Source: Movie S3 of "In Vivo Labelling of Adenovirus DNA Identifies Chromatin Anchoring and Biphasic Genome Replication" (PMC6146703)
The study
The authors put the ANCHOR3 DNA-tagging system into an adenovirus vector so that viral genomes can be followed in living cells. The fluorescent protein OR3-GFP binds and accumulates on the Anch sequence carried by the viral DNA, so a tagged genome can appear as a green spot; unbound OR3-GFP gives a diffuse signal.

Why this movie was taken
It looks at incoming viral genomes in host cells that are in mitosis. Human U2OS cells stably expressing histone H2B-tdiRFP (chromatin) were transfected with OR3-GFP and infected with the replication-deficient vector Ad5-ΔE1ΔE3-ANCHOR3-GFP. At about 3 h after infection, cells with condensed chromosomes were chosen and filmed through cell division. Left panel: OR3-GFP, grey. Middle: merge, OR3-GFP green and H2B red. Right: H2B, grey. Single Z-section, spinning-disk confocal, one frame per 20 s; the printed clock runs from 00:00 to 04:40 (min:s). No scale bar is visible.

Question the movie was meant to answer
Where are the viral genomes relative to the cell's chromatin during division, and what happens to them?

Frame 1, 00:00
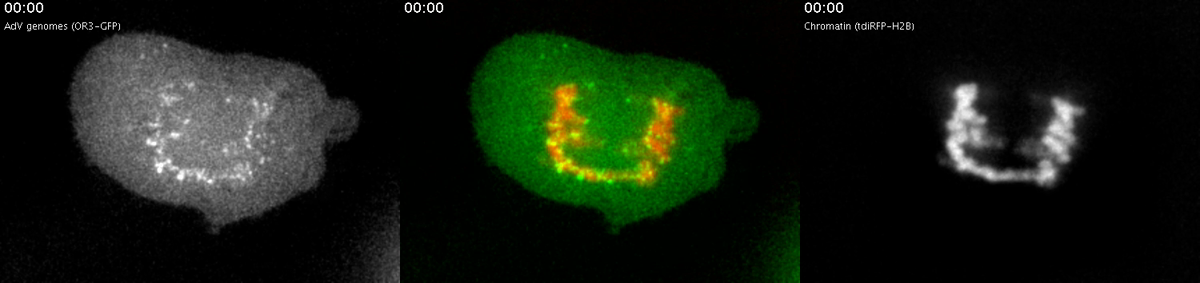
The system is a dividing human cell carrying incoming adenovirus genomes. In an interphase cell, the capsid docks at a nuclear pore and releases its linear DNA, packed with viral protein VII, into the nucleus. In mitosis the nuclear envelope breaks down, so genomes not attached to chromosomes could drift into the cytoplasm and be lost from the daughter nuclei. OR3-GFP marks genomes whose Anch sequence is accessible, so DNA still sealed in capsids would probably go unseen. Without E1 the vector should not replicate, so the spots should represent delivered genomes. The movie tests whether they travel with the chromosomes.

The cell is in mitosis: H2B chromatin is condensed, and unbound OR3-GFP fills the cell with no nuclear boundary. The chromatin forms two masses joined by a continuous arm along one side, with fainter strands between them. This could be early anaphase with bridging chromatin or an abnormal, perhaps multipolar, chromosome arrangement; one optical section cannot decide. Dozens of OR3-GFP spots trace this chromatin, many along its edges and the connecting arm, while only a few lie in the cytoplasm. Such enrichment suggests that genomes associate with host chromosomes, but only shared movement would show they are held there.

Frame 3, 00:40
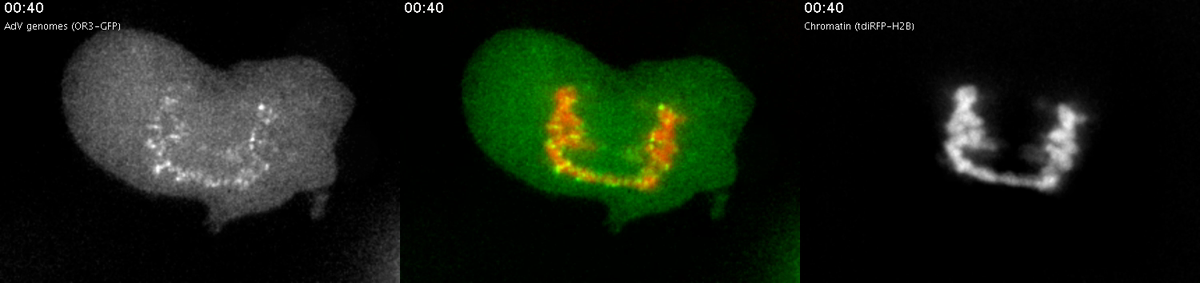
The cell has begun cytokinesis. Its cortex, nearly straight between the two chromatin masses at 00:00, now folds inward on the side opposite the connecting arm, and the cell has lengthened. In animal cells, the anaphase spindle activates RhoA at the equator, and actomyosin contraction then draws in the furrow. This favours anaphase already under way at the start, though a multipolar division remains possible. Blebs come and go at one pole; in other dividing cells, such blebs relieve the pressure raised by furrowing (PMC8065111).

The chromatin separates only slightly, by about 4%. The larger movement is sideways: the mass nearer the blebbing pole slides along the division plane, toward the side with the arm, by roughly a tenth of its length, while the arm still joins it to the other. OR3-GFP spots on that mass slide by about the same amount, strengthening the case for genomes being attached to chromosomes, although flowing cytoplasm could also carry both. Two cytoplasmic spots far from chromatin, visible until 00:20, are barely detectable now; they probably left the optical section, so genome loss cannot be inferred.

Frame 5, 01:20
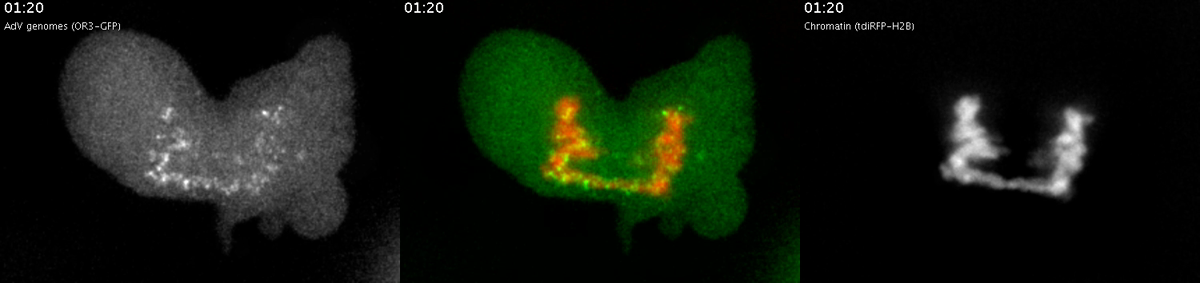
The cell's blebbing now moves its chromosomes. Large blebs burst out at one pole by 01:00, and both chromatin masses lurch together toward that pole by about a tenth of their length, while the cortex of the opposite pole stays put. By 01:20 one bleb is drawn back, new ones swell elsewhere, and the chromatin begins to return. Cytoplasm driven into the weakened pole probably carries the chromosomes with it; in other dividing cells, polar blebs relieve pressure differences between the two halves (PMC8065111).

OR3-GFP spots make the same lurch on both masses, and a bright spot keeps its place at the tip of one of them, the first single-spot hint of a genome carried with a chromosome. Bulk flow could carry loose genomes too, so this is not yet proof of a tether. The masses gain little separation, and the arm between them stays continuous, lined with spots, and hardly thins. One faint spot now lies poleward of one mass, off the chromatin; its origin is unclear.

The actomyosin ring keeps tightening, but from one side: the furrow opposite the arm deepens into a sharp notch while the cortex beside the arm barely indents. One-sided ingression is also known in other cells, such as the worm zygote (PMC12013513).

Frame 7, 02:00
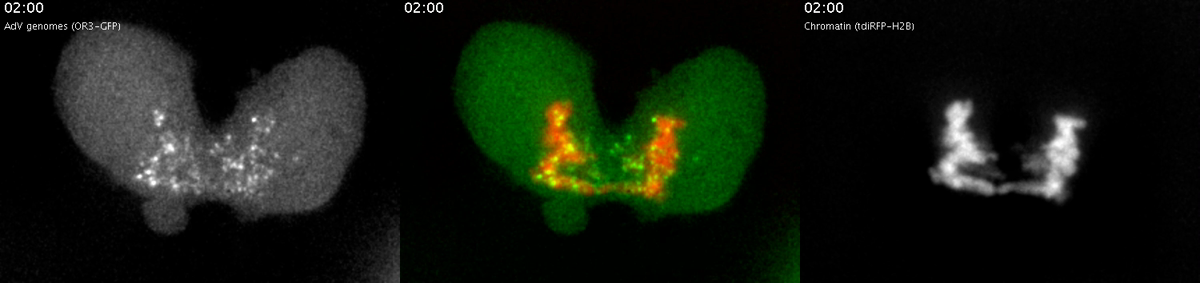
The cell recovers its shape as the blebbing pole rounds up by 01:40, and both chromatin masses swing back away from that pole by about a tenth of their length, undoing the lurch of 01:00. OR3-GFP spots on both masses swing back with them, by nearly the same distance. The bright tip spot stays with its mass, while the poleward spot remains off chromatin.

Each daughter chromatin mass now seems to be drawing its own half of the connecting arm behind it. The arm thins to a narrow neck in the H2B signal at 01:40, and by 02:00 two similar strands meet almost tip to tip. This makes paired sister arms trailing in anaphase, with their ends separating last, more likely than a single tangled bridge; a fine thread still seems to join them. The masses are only about a tenth farther apart than at the start.

Fainter H2B projections become clearer on the inward sides of both masses, and many OR3-GFP spots appear there too. Chromosome arms moving into the optical section with genomes attached would explain this joint appearance, although some spots may be free in the midzone.

The furrow deepens, still mainly from one side. A new bleb emerges from the other daughter half, beside the furrow, by 02:00, so cortical weakness is not confined to one pole.

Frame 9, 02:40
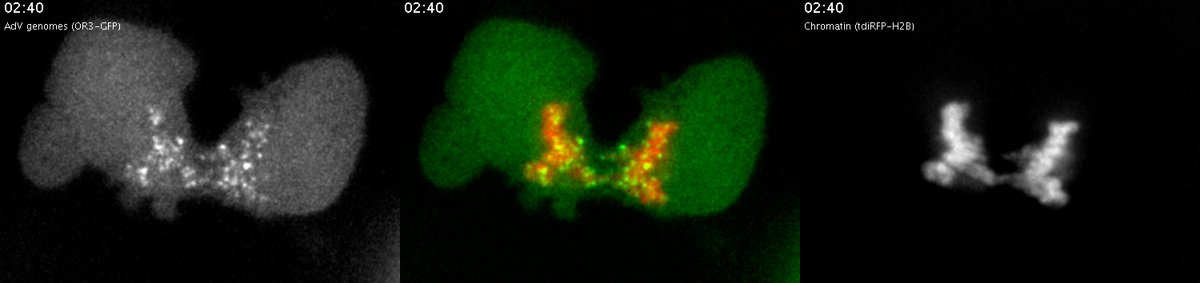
The daughter chromosome sets are disengaging arm by arm. By 02:20 the outer strands no longer meet, and by 02:40 they have mostly merged into their masses or left the optical section. A second, more inward pair now joins through a thin H2B neck. Such turnover fits several long sister arms parting at different times better than one persistent bridge. The masses themselves gain no clear distance, so this is mainly trailing chromatin being gathered in.

OR3-GFP spots remain concentrated on both reshaping masses and their projections, though some lie in the narrowing midzone without clear H2B, perhaps on out-of-focus arms or unattached. The poleward spot is no longer visible.

The furrow pinches the cell to a neck about a third of its starting width around the last strands. The daughter half that blebbed beside the furrow at 02:00 abruptly inflates a large bleb near its pole by 02:40. Both chromatin masses shift slightly toward it, as they did toward the opposite pole at 01:00, so the chromosomes again seem to be pushed toward whichever half blebs. OR3-GFP spots make the same small shift, and diffuse OR3-GFP fills the bleb, but no spots enter: cytoplasm flows out while the visible genomes stay near chromatin, supporting tethering.

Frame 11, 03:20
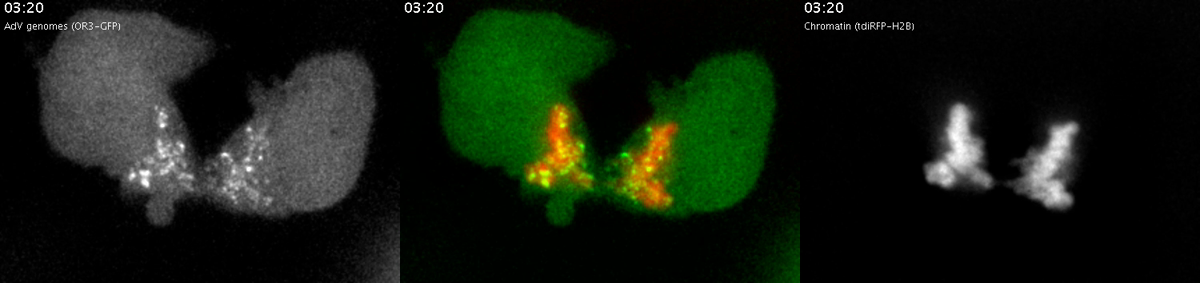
The furrow is splitting the chromatin-associated viral genomes into two sets, one per daughter. The ring pinches the neck to a sliver by 03:20, and the last H2B thread fades from a continuous strand to a faint, possibly broken remnant. The final sister arms are probably parting, although a thread could persist outside this section. The chromatin masses barely move, so the separation comes mainly from furrowing and arm disengagement.

The midzone is almost cleared of OR3-GFP spots, and each cluster keeps the outline of its own chromatin. A few spots remain just off the furrow-facing edge of one mass, yet hold their place, perhaps on out-of-focus arms. Brighter spots at the outer foot of the other mass more likely reflect focus or clustering than replication.

The large bleb is mostly drawn back by 03:00 and gone by 03:20, probably as actomyosin reassembles beneath its membrane. That daughter now bulges over the furrow, while a smaller spot-free bleb persists beside its chromatin. The daughters probably still share cytoplasm, since abscission usually comes much later.

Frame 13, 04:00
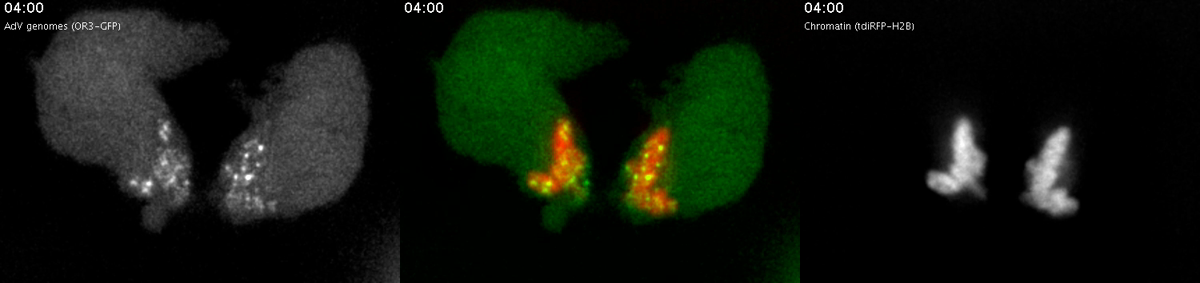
The two chromosome sets have now parted, each keeping its own cluster of viral genomes. The last H2B thread is undetectable by 03:40, and by 04:00 most inward projections have shortened into compact masses, leaving one faint stub beside the furrow. The sets do not move apart and even come slightly closer, so this is mostly trailing arms being gathered in, as expected around late anaphase to telophase.

Both sets slide in parallel along the division plane, away from the side where the furrow came in, by roughly a tenth of their length, while the far cortex of each daughter stays in place. The one-sided furrow closes its neck on that side, so reshaping of the daughters probably carries the chromosomes there. OR3-GFP spots slide with each set by nearly the same distance, including the paired spots at the receding tip of one mass, better evidence for tethering than mere proximity. In the other daughter, spots just off the furrow-facing edge at 03:20 are now on or against chromatin, or out of focus; at least one spot beside the stub remains unassigned. The tether is unseen. Viral protein VII is a candidate: newly made protein VII binds host chromatin late in infection (PMC10519595), but whether genome-bound protein VII does so here is unknown.

Only a faint haze of OR3-GFP, about a seventh of the cytoplasmic level, spans the gap, so a thin cytoplasmic bridge probably persists.

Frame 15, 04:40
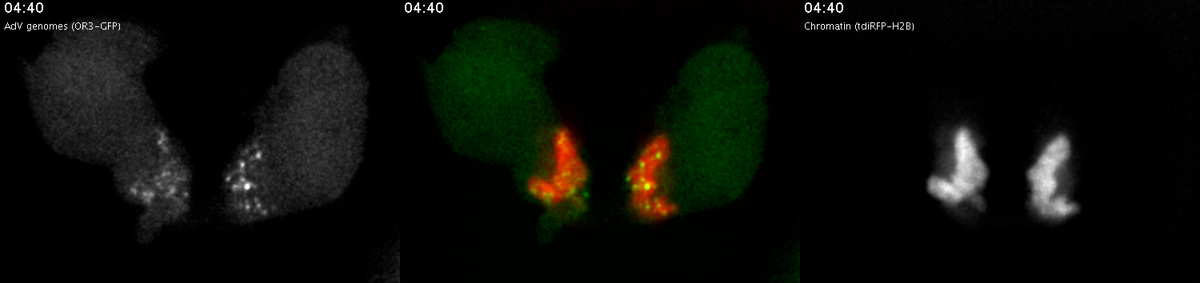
Each daughter chromosome set keeps carrying its viral genomes as it compacts and slides farther along the division plane. Both H2B masses move another twentieth to a tenth of their length toward the side where the neck closed, without moving apart. Their outlines smooth, the stub beside the furrow fades, and one mass becomes more clearly curved, hollow toward its pole, as chromosome sets often are in late anaphase or telophase. On that mass the three brightest OR3-GFP spots keep their arrangement over 40 s while sliding together with the chromatin, as expected for held rather than freely diffusing genomes.

Diffuse OR3-GFP drops by about two fifths in both daughters and by more in a neighbouring cell, so bleaching, dimmer illumination or focus drift is likelier than a cellular response. Spots in the other daughter fade too, while those on the curved mass do not; some probably leave focus, so neither genome loss nor OR3 release can be inferred. One spot beside the stub stays just off visible H2B but travels with that mass, so it may sit on an arm too faint to see; attachment of every genome is unproven.

That daughter pulls in most of its bulge over the furrow, probably by renewed cortical contraction. A barely detectable trace of OR3-GFP still crosses the gap, so a thin bridge may remain. No nuclear boundary is visible, so the movie supports chromosome-associated partitioning without showing enclosure in new nuclei.

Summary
Adenovirus genomes delivered before or during mitosis face a cell without a nuclear boundary; those held on chromosomes can be shared between daughters. At 00:00 OR3-GFP spots outline two H2B masses joined by a chromatin arm, most likely sister sets in anaphase with long trailing arms. The cortex folds inward from 00:20–00:40, almost entirely from the side opposite the arm. When one pole blebs at 01:00, both chromatin masses lurch toward it and swing back by 01:40–02:00; a smaller shift follows a bleb at the other pole at 02:40. Spots move with the chromatin each time. Sister strands appear to disengage one after another: the outer pair by about 02:20, an inner pair around 03:20, with no H2B thread visible by 03:40. Spots clear from the midzone as these arms are gathered in. Both sets then slide in parallel along the division plane, carrying their spots, and by 04:40 each daughter has a compact chromatin mass with its own genome cluster. Abscission and nuclear envelope re-formation are not shown.

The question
The movie largely answers where the visible genomes are. About nine in ten or more of the detected spots lie on or next to chromatin in every frame, although chromatin covers under a third of the cell section, and both daughters end with a cluster. Shared movement supports tethering: over the movie each mass travels along the division plane by about two fifths of the distance between the masses, and its spots travel just as far. Flowing cytoplasm could carry loose particles too, but it does not carry spots into the large bleb at 02:40. The tether is unseen, and a few spots lie off visible H2B. In the paper's interphase controls, a vector without Anch gives almost no OR3-GFP spots, supporting the reporter, but an isolated bright dot can form even in an uninfected cell, so a lone cytoplasmic spot need not be a genome. A single section cannot count genomes or establish equal sharing, and genomes hidden in capsids would probably be missed. Retention in new nuclei remains untested.

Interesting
1. Genomes decorate chromatin edges and trailing arms (00:00–02:40). Viral DNA may favour the chromosome surface or arms over centromeric regions. Confidence is low to moderate, because surface spots are easier to resolve. Test with Z-stacks and centromere labels; deplete protein VII or its host partners to identify the tether. Papillomavirus DNA is tethered to mitotic chromosomes by its L2 protein (PMC9868124), a useful comparison.

2. The chromosome sets gain only about a tenth in distance by 02:00 and come slightly closer again after 03:20, while the furrow closes. Spindle elongation may be weak, or long arms may restrain separation. The small displacement is clear in this section; its cause is uncertain. Label spindle poles and microtubules in 3D, comparing infected with uninfected cells.

3. Chromosomes are pushed toward whichever pole blebs (01:00, 02:40), and genomes follow them but stay out of the large bleb. Tethering could protect genomes from cytoplasmic flow. Confidence is moderate for the joint movement and exclusion, low for protection. Compare an untethered tracer particle of similar size, and suppress blebbing by mild myosin inhibition.

